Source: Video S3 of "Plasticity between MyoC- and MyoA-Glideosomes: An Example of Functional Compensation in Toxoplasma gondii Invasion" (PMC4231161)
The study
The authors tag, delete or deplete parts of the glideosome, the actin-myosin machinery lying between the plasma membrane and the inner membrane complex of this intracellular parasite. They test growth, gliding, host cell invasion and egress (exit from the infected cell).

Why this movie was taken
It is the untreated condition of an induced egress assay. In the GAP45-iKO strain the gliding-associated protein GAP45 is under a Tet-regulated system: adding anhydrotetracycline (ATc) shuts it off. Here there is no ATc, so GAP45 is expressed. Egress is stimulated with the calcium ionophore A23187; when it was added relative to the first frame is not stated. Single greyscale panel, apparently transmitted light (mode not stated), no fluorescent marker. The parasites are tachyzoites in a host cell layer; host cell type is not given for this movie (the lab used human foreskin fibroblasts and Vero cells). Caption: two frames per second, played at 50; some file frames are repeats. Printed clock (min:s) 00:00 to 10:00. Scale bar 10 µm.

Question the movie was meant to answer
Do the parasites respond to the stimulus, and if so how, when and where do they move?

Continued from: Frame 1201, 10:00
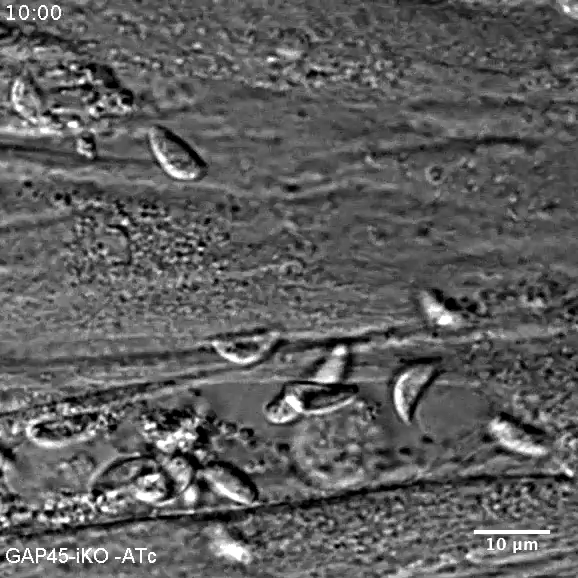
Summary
With GAP45 present, *Toxoplasma* can anchor myosin A beneath its plasma membrane. In other work, raised calcium triggers microneme secretion and motility, allowing parasites to breach the vacuole and glide out. The rosette stayed closed until about 01:52, then sisters narrowed and rearranged. Parasites first protruded from both vacuoles at about 03:30. Several left the main vacuole by 04:12, some apparently through a shared narrow opening, while a granular area beside it, possibly the infected cell's nucleus, became a sharp sphere. The first parasite out probably invaded a neighbouring cell: from 03:48 to 04:27 it squeezed past that cell's border, its constriction staying at the border, then faded among the granules by about 05:33.

From 04:28 the exited parasites mainly pivoted, tipped upright and made brief glides, often staying near the exit. Sisters inside coiled together at about 06:00 and moved toward the large oval nucleus from 06:51, breaking up the confined group by 07:45. One then doubled back along the host border at 08:18–08:30. One late parasite crossed the opposite host border at 09:42–10:00. Several bodies remained within the host outline, and one remained in the second vacuole, so egress was staggered and incomplete.

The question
The parasites respond, and the movie shows this clearly. Closed rosettes at 00:00–01:15 become protruding parasites at 03:30–03:45 and dispersing ones by 04:12. They leave first at the main exit, later toward the large oval nucleus (06:51–07:25), and finally across the opposite border (09:42–10:00). Outside, they glide in short bursts, covering about 8 µm in 9 seconds at 04:03–04:12, but mostly pivot. One goes further and probably enters a new host cell.

The answer on timing is partial, because the time of ionophore addition is unknown and no unstimulated vacuole is shown. This movie alone cannot show that GAP45 is required. In the companion movie with ATc, the main vacuole loosens but its parasites do not visibly disperse over about 15 minutes, which fits a need for GAP45. Calcium, secretion and motor activity were inferred, not seen.

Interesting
First, a tachyzoite seemed to re-invade within a minute of leaving, despite the ionophore. The constriction held at the host border, the broad body beyond it and the loss of contrast afterwards agree; constriction is an accepted sign of entry (PMC3510250, PMC6893294). I am fairly confident, but gliding beneath the cell could mimic it. Staining a junction protein such as RON4, or separating inside from outside parasites with antibody, would decide.

Second, a granular sphere about 11 µm wide sharpened beside the vacuole as parasites left (03:54–04:12), then lost contrast by 06:00. A smooth oval about 9 µm long appeared beyond it from about 05:20. Either could be a nucleus or a host bleb. In the wild-type movie a large oval, probably a nucleus, also becomes sharply outlined after egress, which suggests a host response to egress or ionophore. DNA and membrane-permeability dyes, with ionophore on uninfected cells, would test this.

Third, exited parasites stayed largely local, pivoting with one end raised, and sisters left minutes apart. Patchy adhesion, obstruction, sustained ionophore or a weakened motor could explain this; passive tipping may contribute. Many wild-type parasites in the companion movie also linger near their vacuoles, so a motor weakened in this strain is less likely. I am confident of the behaviour, not the cause. Ionophore washout, different substrates and an actin inhibitor would help.

